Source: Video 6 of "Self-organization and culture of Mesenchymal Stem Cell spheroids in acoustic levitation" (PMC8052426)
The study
The authors use a 2 MHz-class ultrasonic transducer (driven at 2.15 MHz) to hold suspended human adipose-derived mesenchymal stem cells in a closed, perfused PDMS chip, and follow them in culture for 24 h. The standing wave between the transducer and a cover-glass reflector has a series of pressure nodes that can act as traps.

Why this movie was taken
It accompanies the second chip design, a cylindrical well 5 mm in diameter and 10 mm high, made to offer more traps than the first chip. The paper says side viewing is still possible in this chip, but at lower quality. Side views were taken with USB digital microscopes, in ordinary light with no fluorescent marker. The field of view differs between the first and last frames, so the view seems to move along the chip; changes may reflect position, not time. The file has no printed clock or scale bar. The text does not say whether cells or beads are filmed (pink fluid suggests culture medium), nor the time after ultrasound was switched on.

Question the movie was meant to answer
How is the suspended material distributed along the height of the taller cavity?

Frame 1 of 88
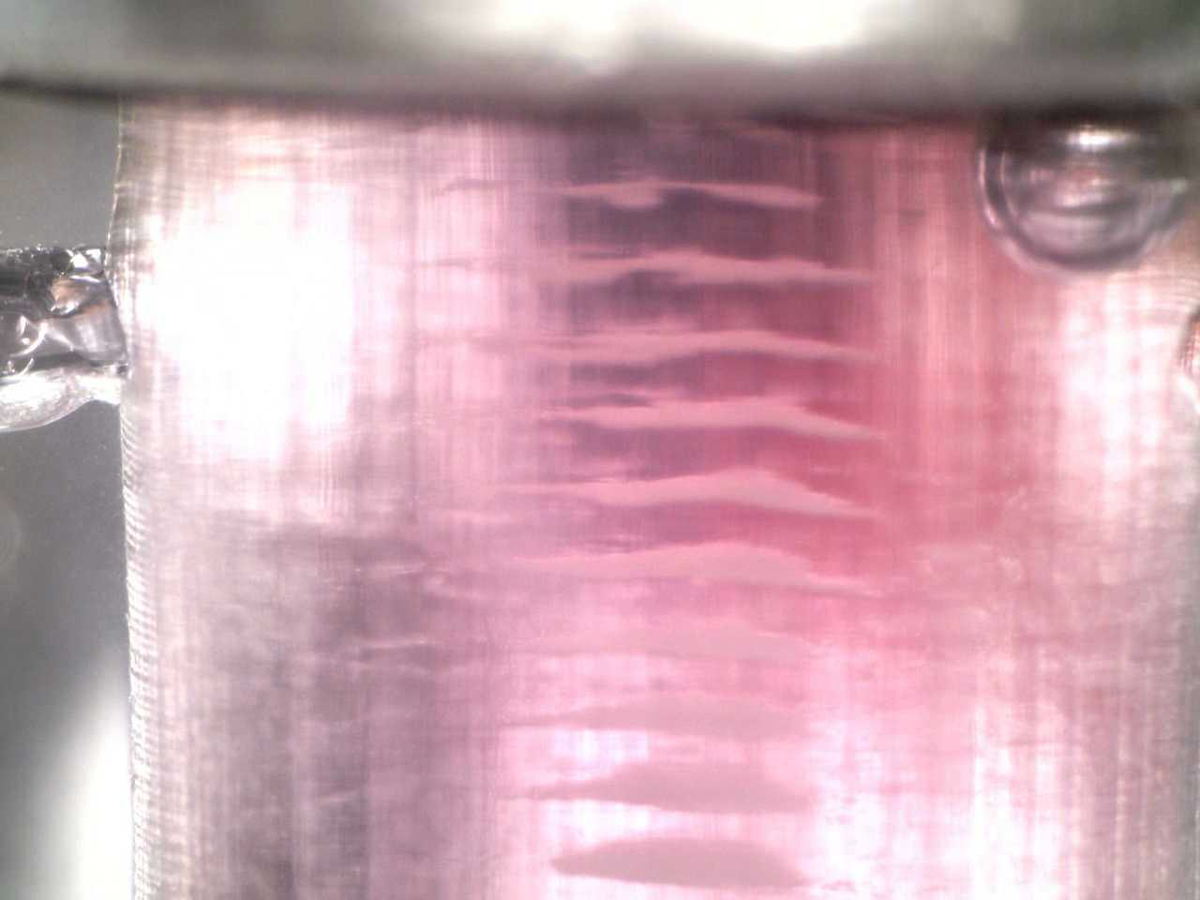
Suspended material, probably the human mesenchymal stem cells though beads are not excluded, is already held in a stack of separate layers in the tall well. Cells are denser and less compressible than medium, so the standing wave's radiation force drives them to pressure nodes and supports them against gravity. Weaker lateral forces gather them toward the axis, and attraction between neighbours packs them. These stem cells normally adhere to a surface; levitated, they have only one another to hold, and in other levitation work such contact lets cadherins bind them into cohesive aggregates. The movie asks how evenly the traps fill along the height.

About ten layers lie at regular intervals in view, with comparatively clear medium between them. At 2.15 MHz nodes should sit about 0.35 mm apart, so a 10 mm cavity could offer nearly thirty; this is only part of the stack. The upper layers are thin, wavy sheets, and the lower ones are thicker and lens-shaped, perhaps because settling before capture loaded lower nodes, although viewing angle could also thicken them. Their switch from pale to dark follows the background light, not cell state. A gas bubble at the upper edge could locally distort the field. Viability and adhesion cannot be judged here.

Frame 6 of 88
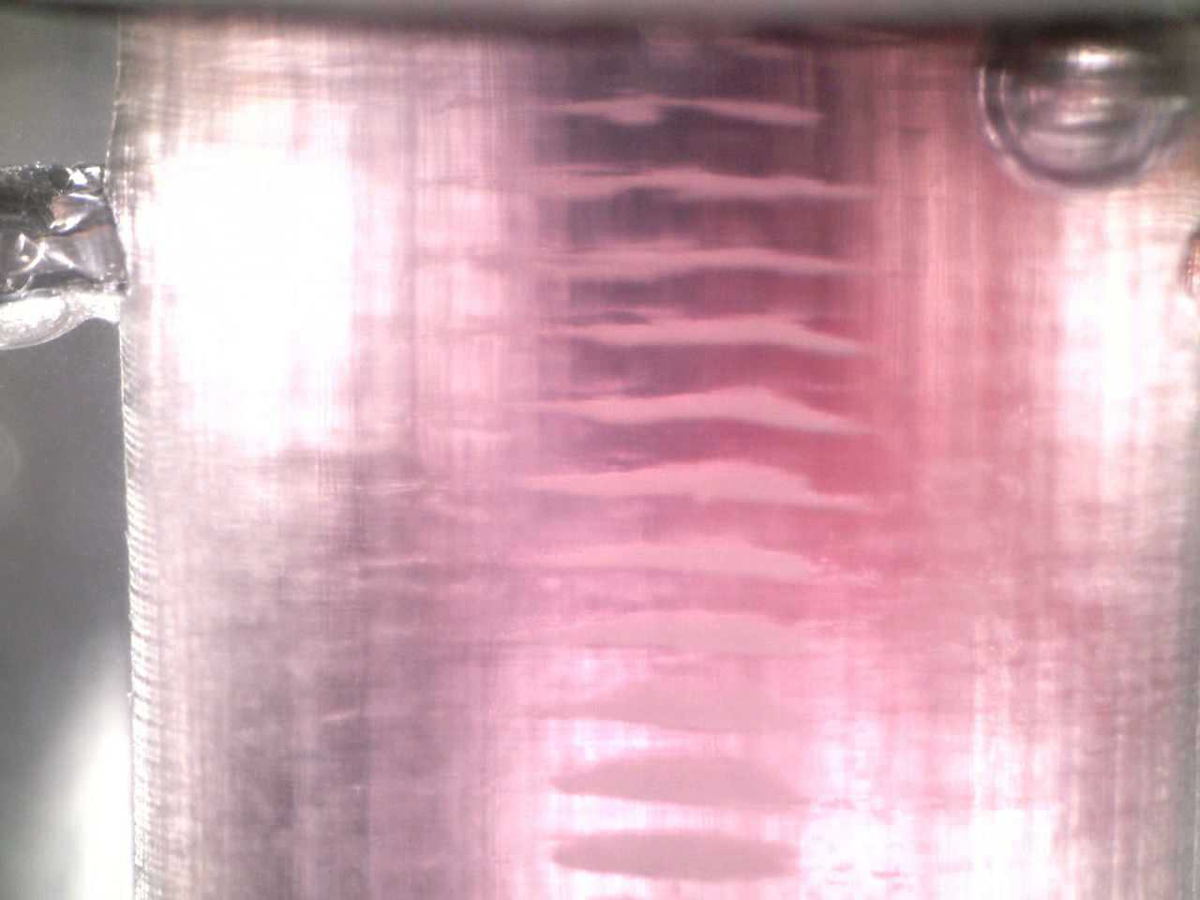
The trapped layers hold their places while the view moves down the well by about one layer spacing. The bubble, the side tubing and the layers all shift together, so nothing has visibly moved up or down relative to the chip. Radiation force is evidently still balancing the weight of the suspended material at each node, and no layer sinks, merges with its neighbour or breaks up.

The move brings one more filled node fully into view, extending the regular stack. This layer is a compact lens, narrower than the sheets above it, so the lower material seems more tightly gathered on the axis. Lateral trapping may be stronger there, although differences in loading or refraction through the curved wall could contribute. One layer that looked dark earlier now looks pale against a different background, which supports the reading that this contrast comes from lighting. Whether the material is cells, and whether it has become cohesive, remains unresolved.

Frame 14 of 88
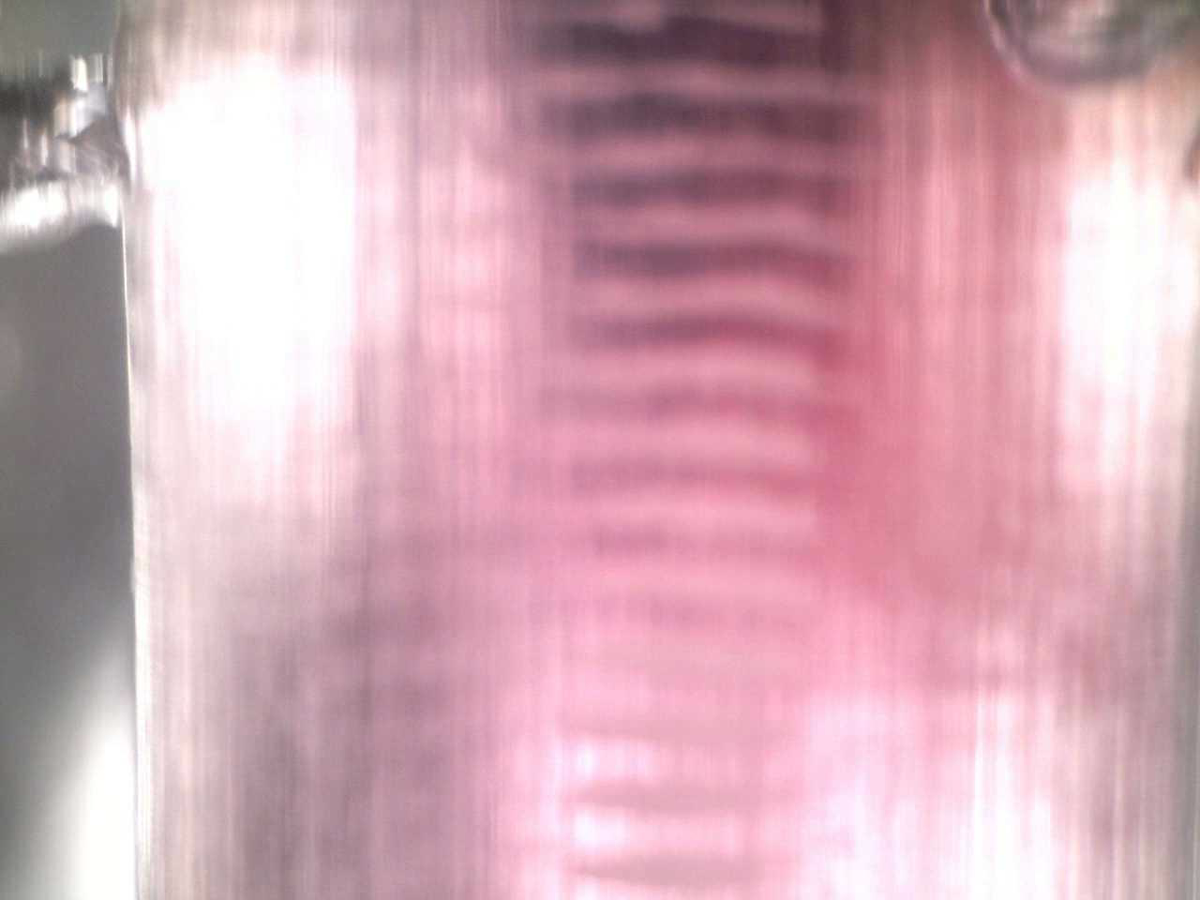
The trapped layers stay at their nodes while the view moves down by nearly one and a half layer spacings. The stack, bubble and side tubing again travel together, so the material is not visibly sinking or rising in the well. The upper sheets look thicker and smoother only because the view was moving; this is not swelling or fusion. Their wavy outlines last until that blur, as expected if radiation force and weight are balanced and any acoustic streaming is too weak to visibly disrupt the layers.

At least one more filled node comes into view below. It holds a compact lens about as wide as the one above, so the gathering toward the axis continues over several adjacent nodes and is not peculiar to a single trap. Probably lateral force is similar across this stretch, though refraction through the wall could contribute. Stable shape alone cannot show cell–cell adhesion, since the sound field could hold loose cells or beads in the same way.

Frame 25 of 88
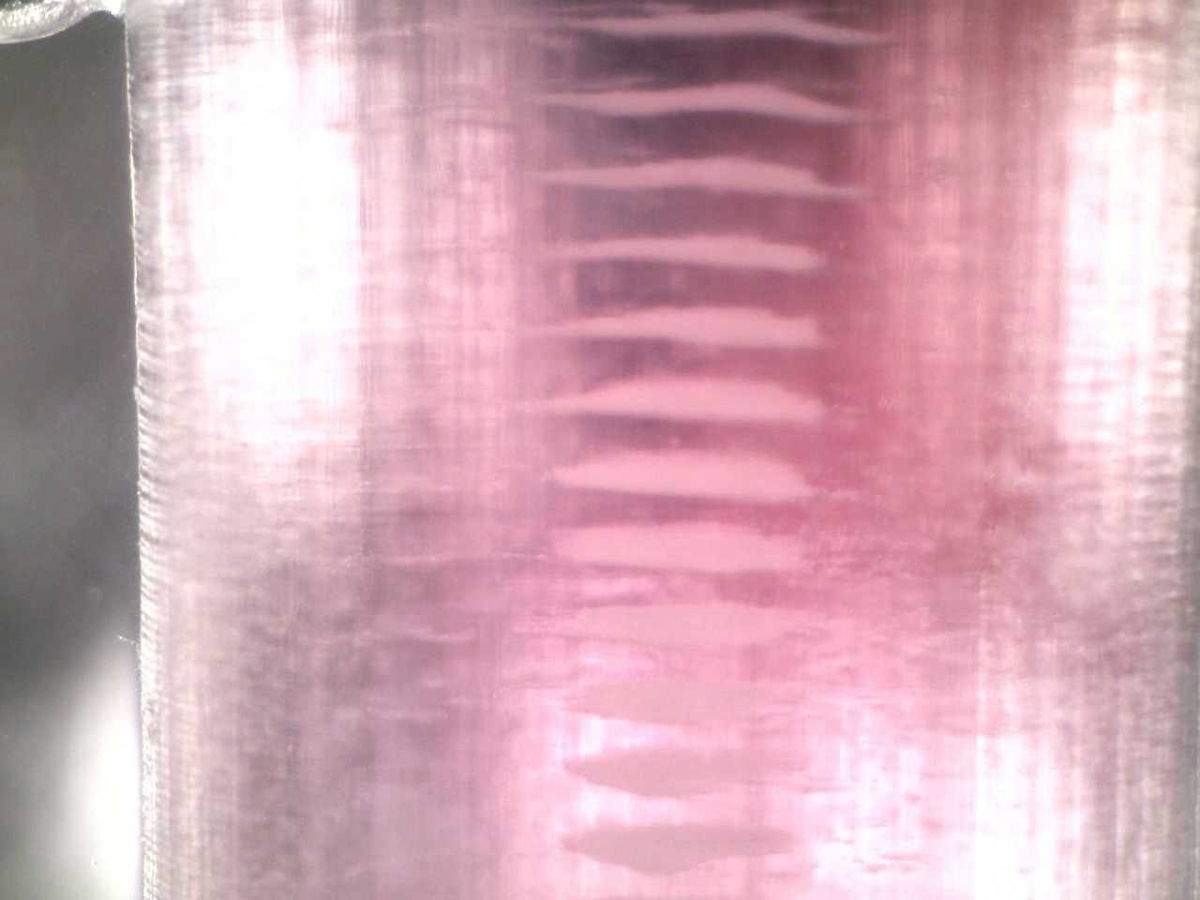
The acoustic trapping keeps extending down the well: the view descends about two and two-thirds layer spacings, bringing nearly three more filled nodes into sight, with no empty trap between them. The layers stay fixed relative to the chip, so nothing visibly sinks or fuses. Once the view sharpens, the upper sheets are thin and wavy again, confirming that their earlier thickening was motion blur.

All the nodes in view are occupied, but not alike. Down the stack, layers go from wavy sheets to lenses about a fifth narrower and a little over one and a half times as thick. If the spacing is the expected 0.35 mm, the lowest appear roughly 1.1 mm wide and up to 0.2 mm thick, about ten cell diameters at most if these are stem cells; the curved wall may stretch the width. Such lenses would be multilayered aggregates, where inner cells would probably depend on diffusion for oxygen and nutrients. Stronger lateral trapping or heavier loading lower down could explain the gradient; refraction or oblique viewing could exaggerate it.

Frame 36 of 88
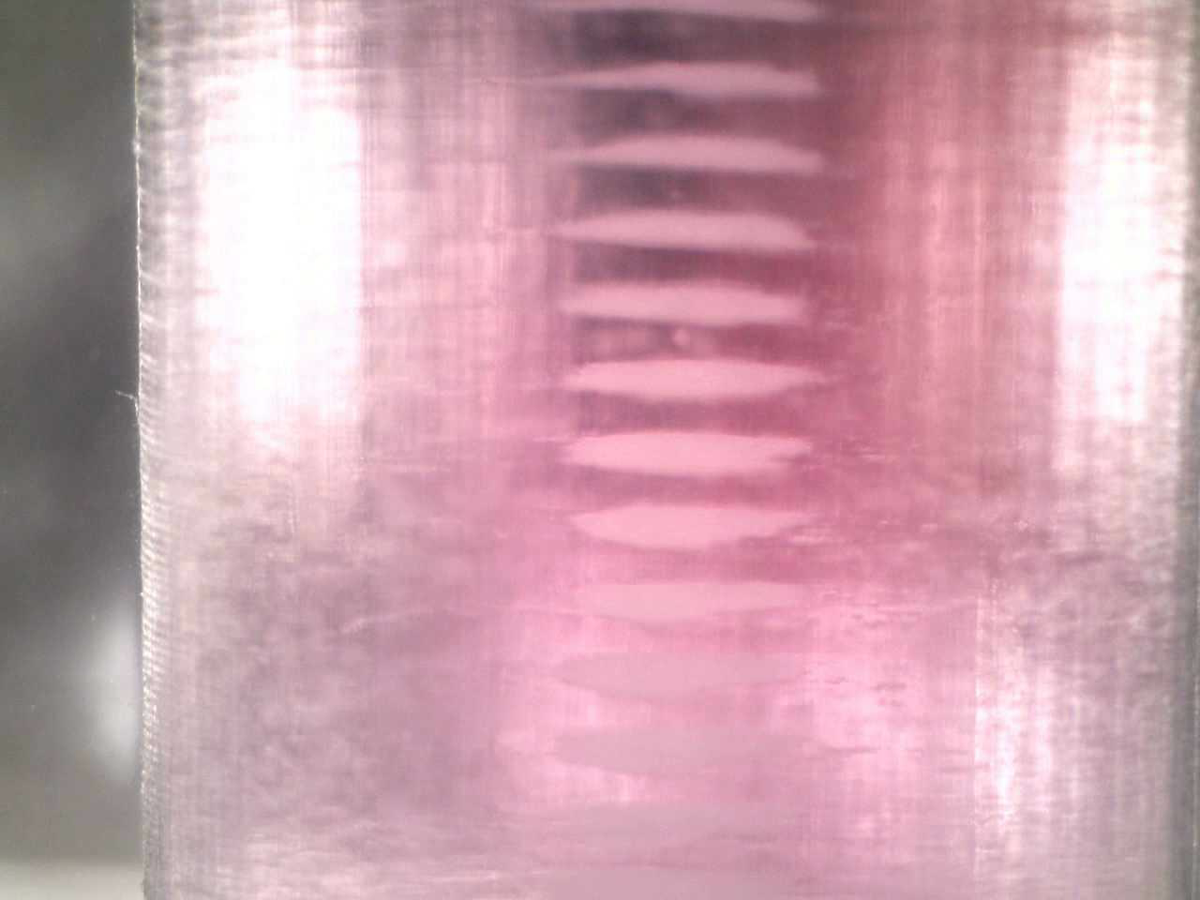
The standing wave holds material at every node in view as the survey descends a little over three layer spacings, bringing in at least two more filled traps and a fainter probable third. The layers travel with a mark on the chip wall, so they show no sinking or merging, and radiation force still supports them.

The gathering toward the axis appears to level off here: the newly seen lenses are about as broad as those above, suggesting similar lateral trapping and loading over this stretch. Several layers that I could follow look a tenth to a fifth thinner now that they sit higher in the view. Viewing angle or lighting therefore probably exaggerates the thickness gradient, and the ten-cell estimate is an upper guess. Two small bodies lie about midway between layers, close to the axis, and keep their places. Midway is where the pressure antinodes should be, and particles softer than the medium collect there, as silicone and lipid do in other standing-wave work (PMC3706277, PMC5378755). They could be lipid or silicone debris held by the field, or marks on the wall. Poor contrast low down cannot be read as sparse loading, and cell–cell adhesion remains untested.

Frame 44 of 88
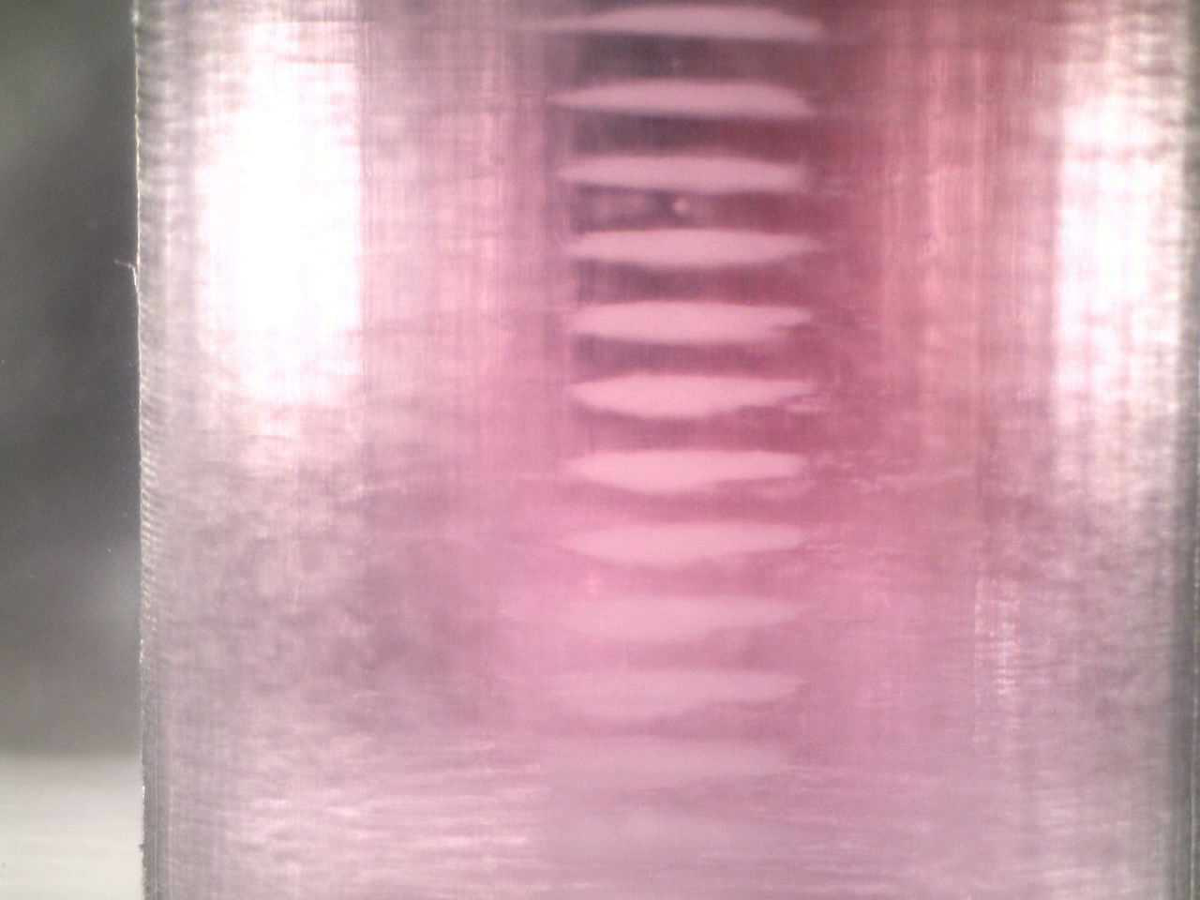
The standing wave keeps its traps loaded deeper into the well: the view descends a little under two layer spacings and finds no empty node. The layer that was only probable before is now a clear lens, with another below it and the faint trace of a third. Layers move exactly with the mark on the chip wall and keep their individual outlines, so radiation force still balances weight without visible sinking or fusion.

The newly clear lenses match their neighbours in width, so gathering toward the axis probably stays similar over this stretch. Some previously faint lower layers now stand out against a different background, confirming that their faintness was not sparse loading.

The small body between two layers still sits halfway between them, close to the axis. A free clump of cells should be drawn to a node instead, as should a bubble of visible size at this frequency. A soft or light particle, such as a lipid droplet or silicone fragment, would rest at just this antinode. Similar bodies sit midway between layers in two other recordings of this study, which favours trapping there, although a wall mark is not excluded.

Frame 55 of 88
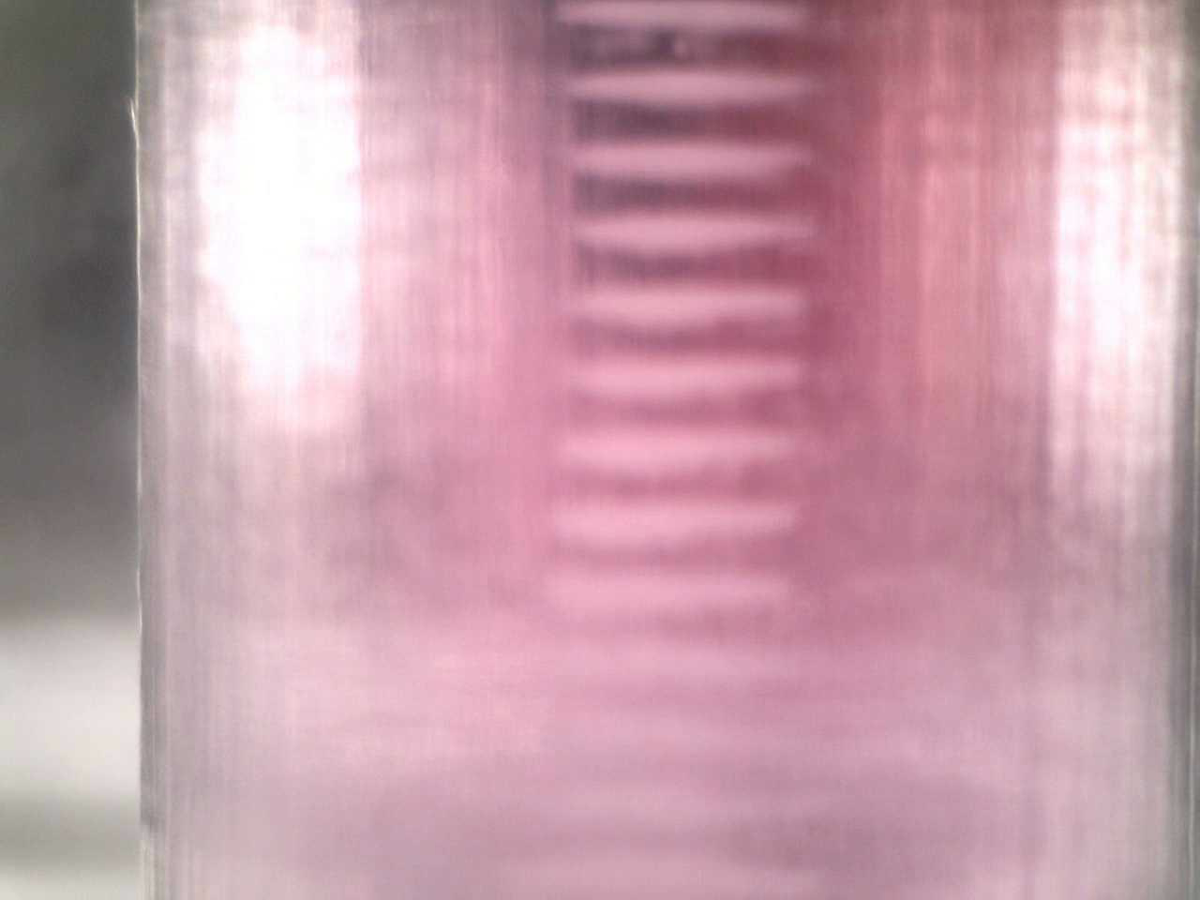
The standing wave still holds material at every node that can be resolved, as the view descends a little over two more layer spacings. Layers, wall mark and the small body between two nodes move up together, so nothing sinks or fuses. The flatter, bar-like outlines are motion blur: the lenses keep their shape whenever the view steadies.

A layer that was a faint trace is now distinct, about as wide as its neighbours, and another shows weakly below it. By my count, roughly twenty nodes have now proved filled, against nearly thirty predicted for 10 mm. Fainter bands lower still may be more layers or reflections near the chip base, so whether trapping reaches the bottom is open.

The lower layers sit slightly off the line of the upper ones, although the chip edge stays nearly straight. Probably the lateral trapping axis is tilted a little, following the sound beam, but refraction could mimic this. Even spacing shows regular trapping, not cell adhesion or viability.

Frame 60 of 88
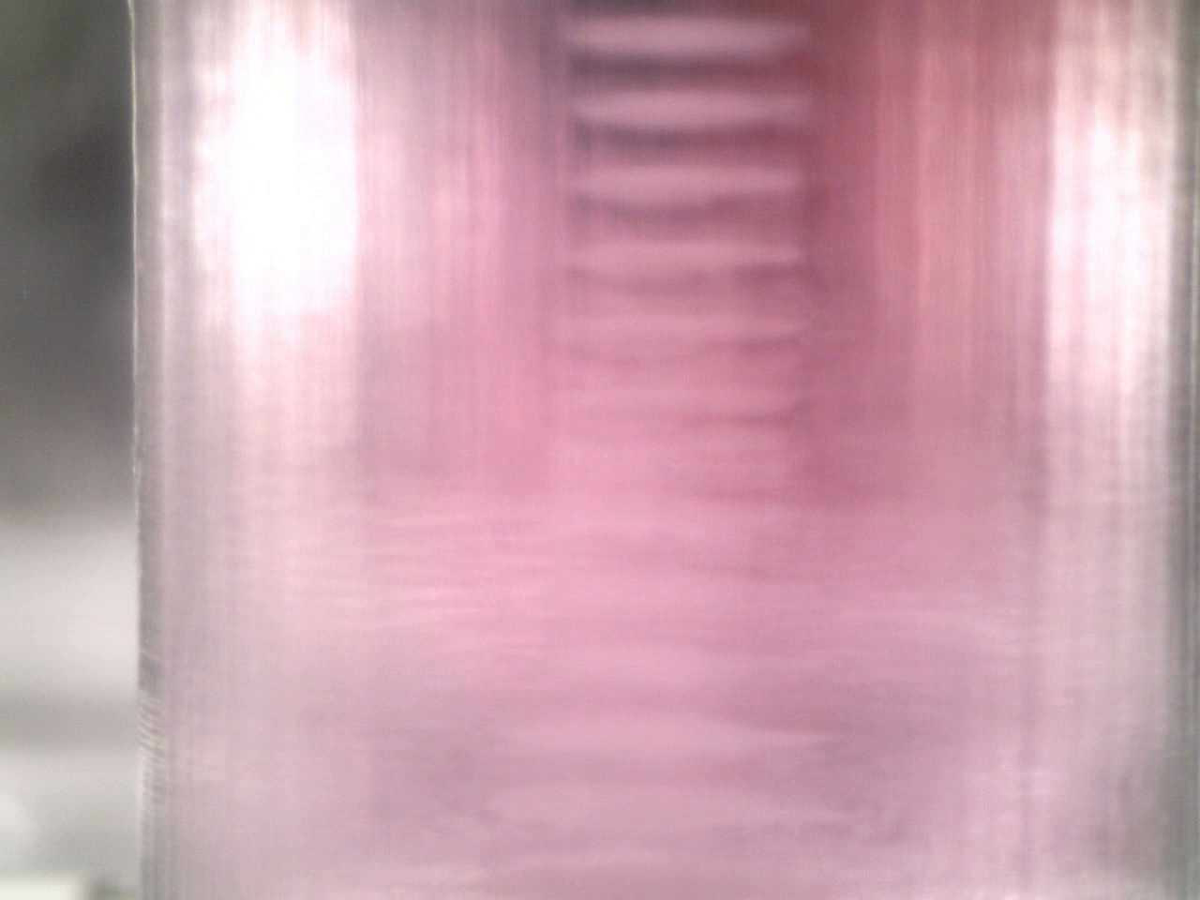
The standing wave still supports every resolved layer as the view descends about one and two-thirds layer spacings. While the view rests, the lenses keep crisp, tapered outlines and stay still, so any acoustic streaming is too weak to shift them visibly over this short pause. Their fading at the end coincides with renewed motion and is blur, not dispersal of the trapped material.

The faint bands below now bear on how deep trapping reaches. They fall about four or more layer spacings below the last distinct lens, roughly in step with the stack, and rise with it. That fits more filled nodes seen through a roughened stretch of wall, which would take the count to perhaps the mid-twenties of the nearly thirty predicted. A reflection could also keep this spacing, so these are only probable. The bands look broader than the lenses above: lateral gathering may be weaker near the base, or the wall may be smearing them. Cell identity and adhesion remain untested.

